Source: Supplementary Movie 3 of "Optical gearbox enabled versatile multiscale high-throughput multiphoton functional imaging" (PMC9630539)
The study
The authors build a module that lets common laser scanners make many short, fast scans in place of one wide scan, and use it for two-photon imaging in the brains of live mice.

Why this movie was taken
It demonstrates volumetric calcium recording in awake mice. Neurons express the calcium sensor GCaMP7f (delivered by AAV under the Syn promoter; brighter when calcium rises), shown in greyscale. In the paper's 3D recordings, a large structural volume is acquired first; then 20 user-chosen 2D slices at different depths and positions, covering cell bodies and primary and secondary dendritic branches, are visited at 10 volumes per second. There are two panels. Left: apparently a projection of the structural volume. Right: apparently the time-lapse recording of the same field, with a clock running from 0.0 to 59.9 s. The panel roles and how the slices are combined are inferred, not labelled. Scale bar 20 µm.

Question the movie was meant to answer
How do calcium signals in the cell bodies and dendritic branches of neurons spread through a 3D volume behave over time?

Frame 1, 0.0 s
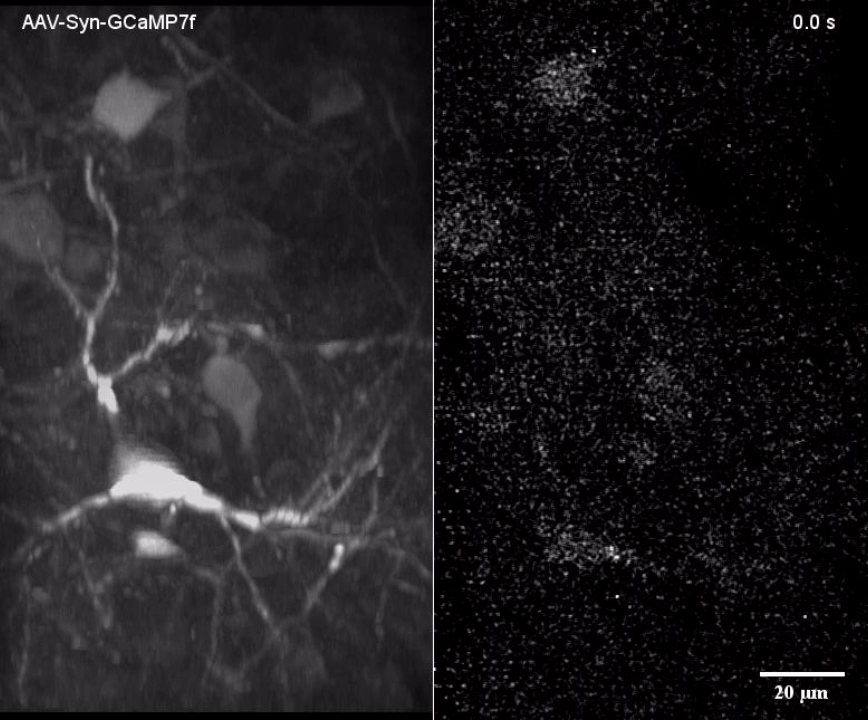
These are neurons in the brain of an awake mouse, made to express the calcium sensor GCaMP7f. The structural volume shows one strongly labelled neuron, whose cell body gives off several thick primary dendrites that split into thinner branches, among dimmer neighbouring cell bodies and fine processes. Dendrites collect synaptic input and the cell body integrates it. When a neuron fires, the spike opens voltage-gated calcium channels at the soma and can travel back into the dendrites; in other work, NMDA receptors and local dendritic spikes also admit calcium to single branches. GCaMP7f brightens as it binds this calcium, then dims over a few hundred milliseconds or longer as pumps and exchangers clear it (about 0.28 s half-decay in mouse visual cortex, PMC10060165). Sampling somata and branches together can show whether calcium rises cell-wide or stays local.

At the start, the sampled neurons look near rest. A few somata, including one at the field's edge, stand faintly above the noise, as expected of a sensor that is dim at low calcium, and the dendrites are barely traceable. One small bright spot lies beside the lowest patch, too little in a single frame to call activity. The steps and bands in the strong neuron's structural image probably come from projecting stacked slices, so they say nothing about firing.

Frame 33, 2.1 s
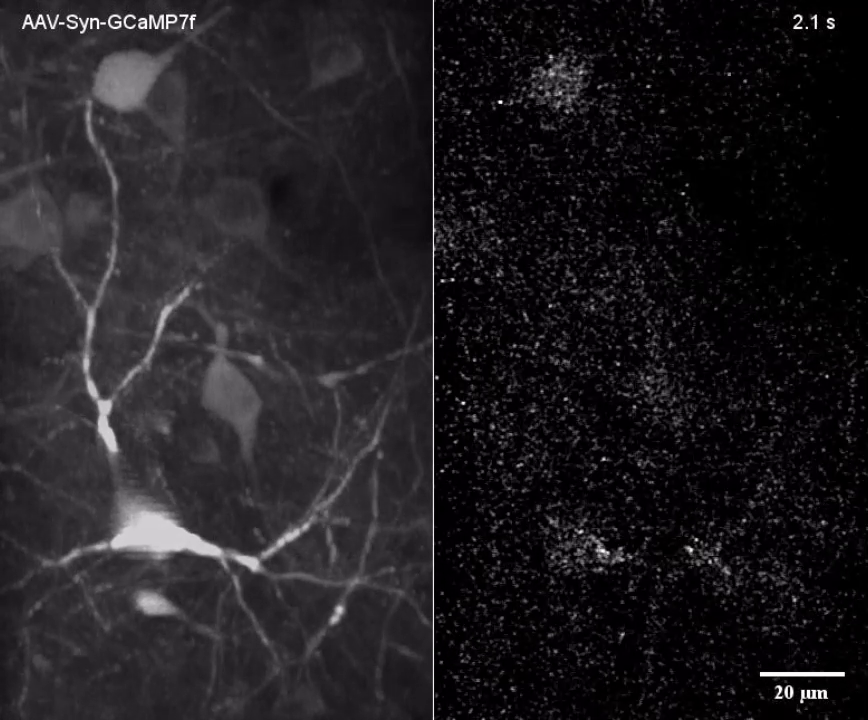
A thin neurite beside the strong neuron has the first calcium transient, with no matching rise in the strong neuron's soma. A curving dendrite and a straight branch descending nearby brighten within the first second, peak at about 1.1 s and are half gone by 1.9 s, a time course that suits GCaMP7f binding and releasing calcium. They probably belong to another cell whose soma is not sampled: the curving dendrite bends away from the strong neuron's lateral primary dendrite, and the descending branch takes a different line from the strong neuron's own. A back-propagating spike could raise calcium steeply in such thin processes, as could synaptic input driving a local dendritic event.

The soma at the field's edge dims over the same period, perhaps clearing calcium from activity before the recording. A fine process shows briefly near the uppermost soma. By 2.1 s a short, thicker neurite is brightening near the base of the lateral dendrite. The uppermost soma holds its position to within about half a micrometre, so sideways movement does not explain these changes. A small axial shift remains possible, because in other work a few micrometres of it changes thin structures far more than somata (PMC7318612).

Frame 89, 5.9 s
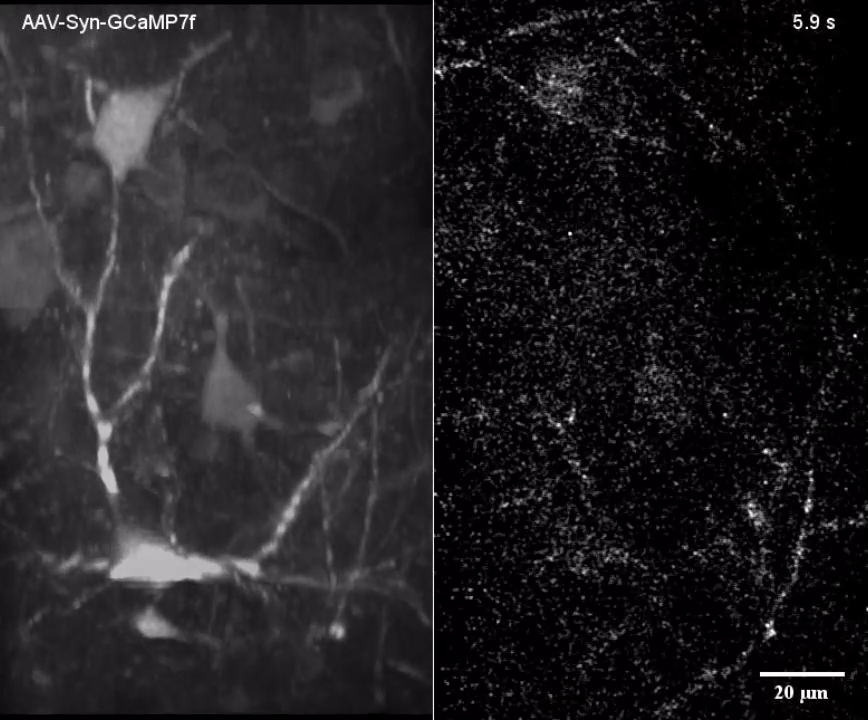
Several neurites near the strong neuron have separate calcium transients while the sampled somata stay close to rest. A short, thick neurite at the base of the strong neuron's lateral dendrite rises from 2.0 s, peaks at 2.7 s and is half gone by 4.0 s. It lies slightly off that dendrite's line and branches away from it, so it probably belongs to another cell; the lateral dendrite itself stays barely traceable. Near 2.3–2.9 s a second short process crosses close to the oblique dendrite.

Processes beside the uppermost soma then brighten from about 5.0 s, and a branching group on the field's far side, with a long curving process, follows from about 5.5 s and is still rising at 5.9 s. The half-second stagger suggests more than one parent cell. Spikes or strong synaptic input in unsampled cells could produce these signals without a visible somatic rise; in other work, locomotion raises dendritic calcium activity in cortical neurons (PMC6974354).

The uppermost soma moves less than about 0.5 µm, so sideways movement cannot bring these neurites into view. An axial shift could still contribute, since it would affect thin processes most.

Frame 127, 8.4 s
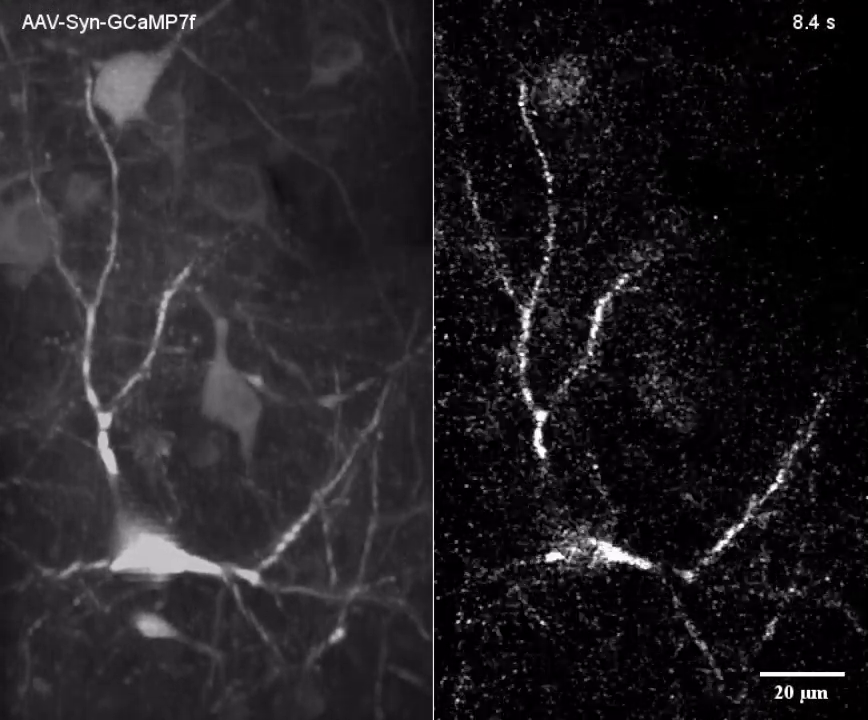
The strong neuron has its first cell-wide calcium rise. Its soma, trunk, apical fork, oblique dendrite and proximal lateral dendrite all start to climb within about 6.4–6.8 s and are still climbing at 8.4 s. Its thinnest branches become traceable last, probably because they start dimmest. The far-side neurites do the opposite: they peak near 6.3 s, the long curving process is half gone by 6.7 s, and the branching group is half gone by 7.9 s. They therefore look like a separate cell or cells clearing a brief transient.

Once bright enough to follow, the strong neuron's dendrites hold their positions to within about 0.1 µm, and the uppermost and middle somata barely change. Tissue realignment is therefore an unlikely explanation.

Soma and many branches rising together suggests repeated firing, with back-propagating spikes opening calcium channels throughout the tree. Spikes cross dendrites in milliseconds, so the ramp of about two seconds more likely reflects calcium summing over many spikes than one slow wave; which compartment led cannot be resolved. The soma's dimmer middle may be its nucleus, which GCaMP usually avoids.

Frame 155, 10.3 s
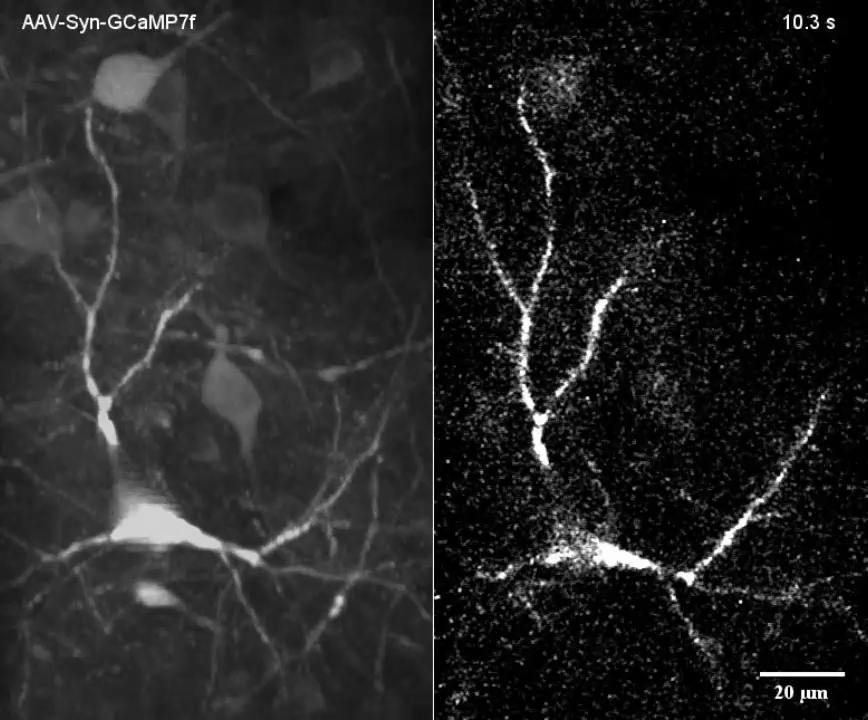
The strong neuron's calcium is still climbing across its whole tree, though more slowly. Between 8.4 and 10.3 s the lateral primary dendrite, trunk, oblique dendrite and apical branches each brighten by roughly a third to a half, and the dimmer, trunk-facing side of the soma by nearly a half; the side facing the lateral dendrite is close to the display's ceiling, which hides part of its rise. GCaMP7f would dim noticeably over two seconds after a brief burst, so calcium must still be entering faster than pumps remove it, most simply through continued spiking that back-propagates into the branches. No sampled branch of this cell rises and falls alone, which argues against a local dendritic event, although this noise could hide a small one.

Thinner parts join the rise: a side branch running outward from the lateral dendrite becomes traceable from about 9.1 s, and the basal dendrite on the opposite side is clearer by 10.3 s. The dendrites keep their positions, so brightening in place, not realignment, accounts for this. The uppermost and middle somata stay dim, so the activity is not shared by all sampled cells.

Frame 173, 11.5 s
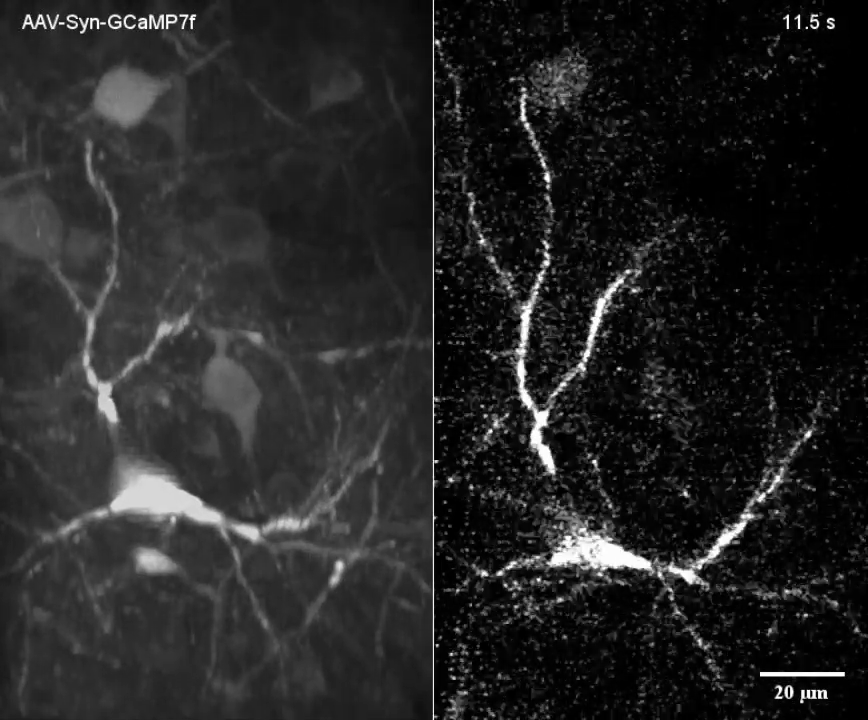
The strong neuron keeps its calcium raised throughout the tree, and its compartments now diverge: thin branches level off while the soma and trunk keep filling. The oblique dendrite and the apical fork's upper branches hold nearly constant from 10.3 to 11.5 s, whereas the trunk and proximal lateral dendrite gain a little more. The soma's dim, trunk-facing side fills steadily, by about a third. Small dendrites probably reach a balance between entry and clearance sooner, because pumps sit on more membrane per unit volume, while the large soma goes on summing calcium from repeated spikes.

Neighbouring neurites become active alongside. From about 10.4 s a short process beside the apical trunk and a longer one reaching toward the soma rise together, peaking near 11 s. By 11.5 s a thin curving dendrite beside the outer lateral dendrite makes that dendrite look partly doubled. The strong neuron's branches do not shift, so these are more likely other cells' neurites carrying calcium than the result of movement; their timing could reflect shared input. The middle soma remains faint, and the uppermost soma steady.

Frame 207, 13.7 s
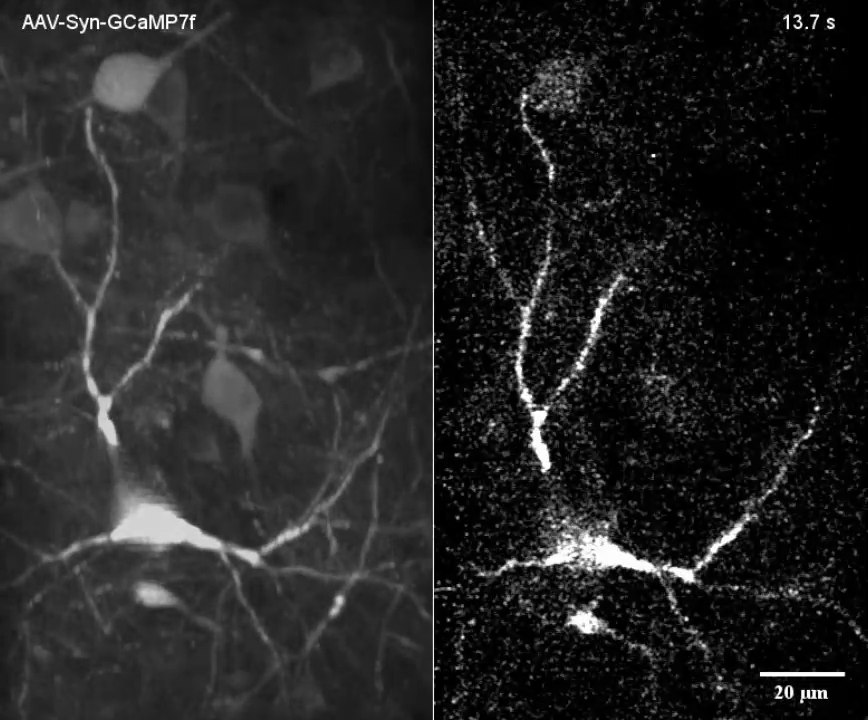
A second sampled cell fires beside the strong neuron as the strong neuron's own calcium peaks. The small structure beneath the soma begins to brighten at 11.9 s, reaches half its rise by 12.1 s and peaks near 12.9 s. A process trailing from it, and another that runs up past the strong soma beside the trunk, brighten with it. A compact body and its processes rising together, within a second and in place, suits a burst in a small or partly captured neuron; the structural volume shows the same body and trailing process.

The strong neuron's soma is brightest near 12.0–12.4 s, partly clipped by the display. From about 13.3 s its thin branches begin to fall: by 13.7 s the descending basal branch, long apical branch and oblique dendrite have each lost roughly a sixth to a quarter of their signal, while the trunk and soma hardly change. Firing has probably slowed, letting clearance get ahead of entry, first in fine branches with their high surface-to-volume ratio. The lateral dendrite does not move; the curving neurite beside it and the short process beside the trunk are fading. The uppermost and middle somata remain dim.

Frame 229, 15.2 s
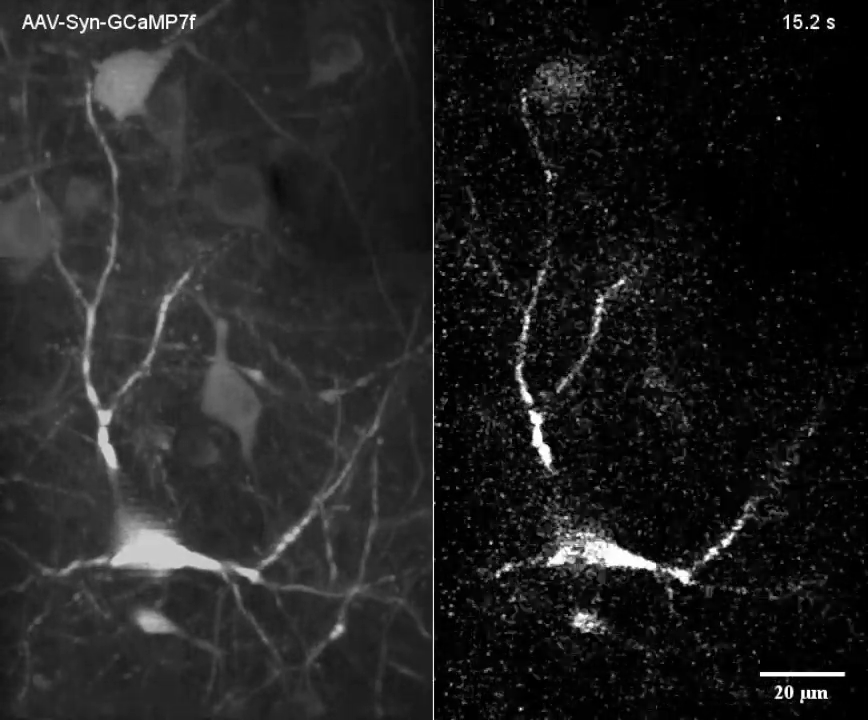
The strong neuron is now coming down from its calcium plateau: firing has probably slowed or stopped, so pumps and exchangers remove calcium faster than it enters. The fall is graded by compartment. Between 13.7 and 15.2 s the descending basal branch loses about two thirds of its raised signal, the long apical branch about half, and the oblique and proximal lateral dendrites well over a third, while the trunk loses only about a tenth. The soma stays bright, as expected if thicker compartments clear calcium more slowly, although near-saturated display hides some of its fall; its dimmer trunk-facing side is declining.

The branches dim without shifting position, and their loss far exceeds a slight dip in the uppermost soma, so neither movement nor a general loss of signal explains the decay. The oblique dendrite's patchy look at 15.2 s is what a thin, dimming branch would give.

The small neuron beneath the soma is past its peak and has lost around two fifths of its signal by 15.2 s. Its finer processes fade earlier than its body, so its gradual decay also looks like calcium clearance, not drift through the slice.

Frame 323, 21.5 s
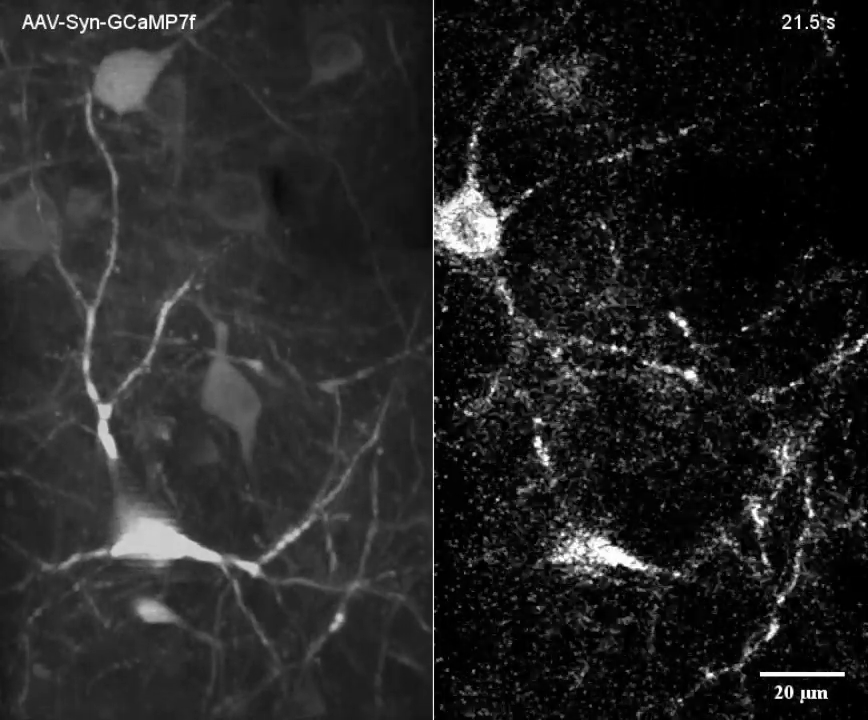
The strong neuron has largely come down, and a neuron at the field's edge, called the second neuron from here on, has now fired. With calcium entry over, pumps and exchangers clear the strong neuron's thin branches first: its outermost lateral dendrite is lost by about 17 s, the apical fork, oblique and proximal lateral dendrites by about 19–20.5 s, leaving its soma and trunk base bright.

The second neuron's soma starts rising at 20.8 s and peaks at 21.5 s, with a darker centre at first where the nucleus probably excludes GCaMP7f. Dendrites radiating from it rise with it, from about 20.9 s, suggesting a burst whose spikes invade its tree. The uppermost soma keeps its position and brightness.

Neurites on the opposite side, including the branching group active at 6 s, begin at about 20.7 s, no later than the soma. At 6 s they brightened without this soma, so they probably belong to another cell, and shared network drive is the simplest link. A slanting process and a forked neurite begin at about 21.1 s. The strong neuron's soma also brightens slightly but its trunk does not, so a few extra spikes or overlying neurites could be responsible.

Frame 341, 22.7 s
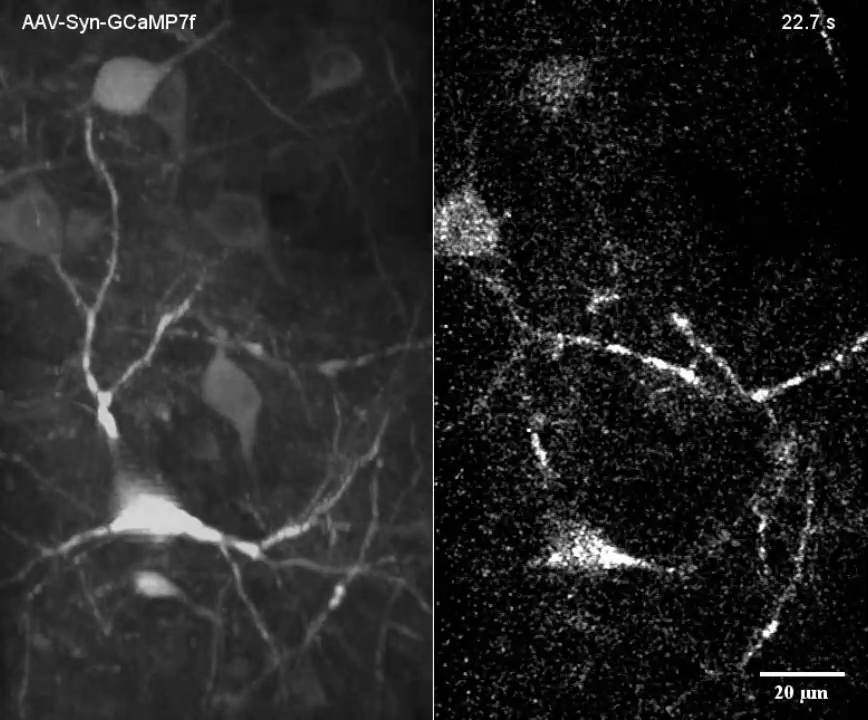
The second neuron is already recovering from its calcium rise, which suggests a brief burst rather than the sustained firing inferred in the strong neuron. Its soma peaks at 21.5 s and has lost about two fifths of its raised signal by 22.7 s. Its thin side dendrite goes first, half gone by 21.7 s and largely lost by 22.0 s; the dendrite leaving the soma's far end is half gone by 22.3 s, probably because clearance is fastest in fine processes. The descending dendrite declines more slowly.

The process that seems to continue that dendrite toward the middle soma behaves differently: it goes on brightening until 22.4 s, nearly a second after the soma's peak. A forked neurite beyond it rises and peaks together with it. Continued local calcium entry, or another cell's neurites firing slightly later, could explain the lag. A short hooked process appears alongside. These structures hold their positions to within about 0.3 µm, so sideways movement does not explain them, though an axial shift cannot be excluded.

The strong neuron's soma is a little brighter than before this episode, with its trunk unchanged, and is starting to fall again by 22.7 s.

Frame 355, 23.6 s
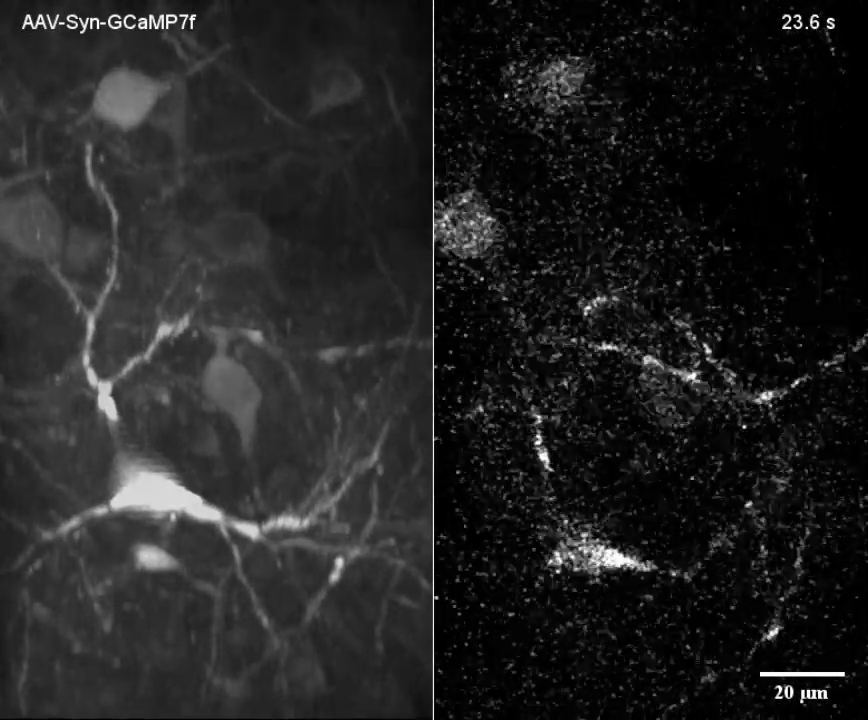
The calcium rise that spread through the second neuron and the neurites on the opposite side is now dying away, with pumps and exchangers outpacing entry. The second neuron's soma is half down by 23.1 s and its descending dendrite nearly lost by 23.5 s. The process continuing toward the middle soma and the forked neurite outlast it, each about half gone by 23.6–23.7 s; the branching far-side group is half gone by 23.3 s. Their overlapping rise and fall fits common network drive, but does not show that they belong to one cell.

The neurites fade in place, the fork holding its position to within about 0.3 µm, so clearance accounts for the change better than movement. Short processes flanking the uppermost soma brighten briefly near 23.3–23.5 s, another small neurite signal without a rise in that soma. The middle soma keeps its faint resting brightness, with no sign of firing.

The strong neuron's soma gives up the small gain it made around 21–22 s and keeps dimming, while its trunk base declines slowly. Only a faint trace of its lateral dendrite remains, with no clear new rise.

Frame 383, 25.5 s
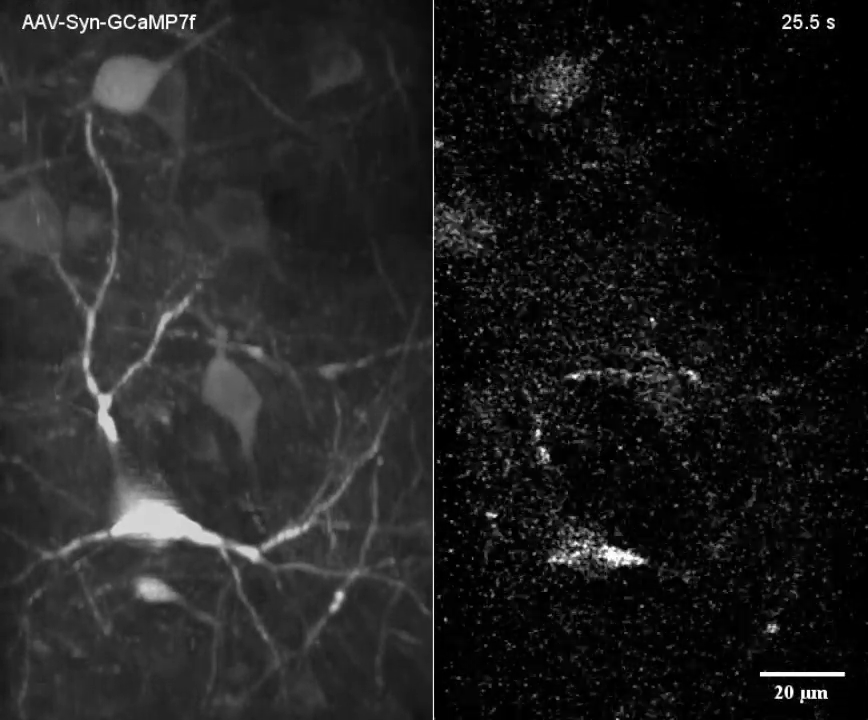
The calcium raised in the second neuron and the opposite-side neurites keeps draining away, with no new burst in any sampled soma. The second neuron's soma fades slowly, keeping about a fifth of its raised signal at 25.2 s. The fork loses its upper limb and hooked companion by about 24.5 s, while its outer limb thins but is still faintly traceable at 25.5 s. The slower loss from the soma is consistent with its larger volume relative to membrane, where pumps and exchangers work.

The strong neuron's trunk base shrinks to a few spots and its soma keeps dimming, probably late clearance of leftover calcium.

The neurite slanting past the middle soma breaks into patches by 24.5–24.8 s, and a nearly horizontal, arched process brightens beside it, peaking near 25.2 s. A fine vertical process on the other side of the strong neuron appears at the same moment. The uppermost soma holds its brightness and moves by less than about 0.3 µm, and the middle soma does not rise, so brief calcium entry in unsampled cells' neurites is a good explanation. An axial shift bringing other neurites into the slices remains possible.

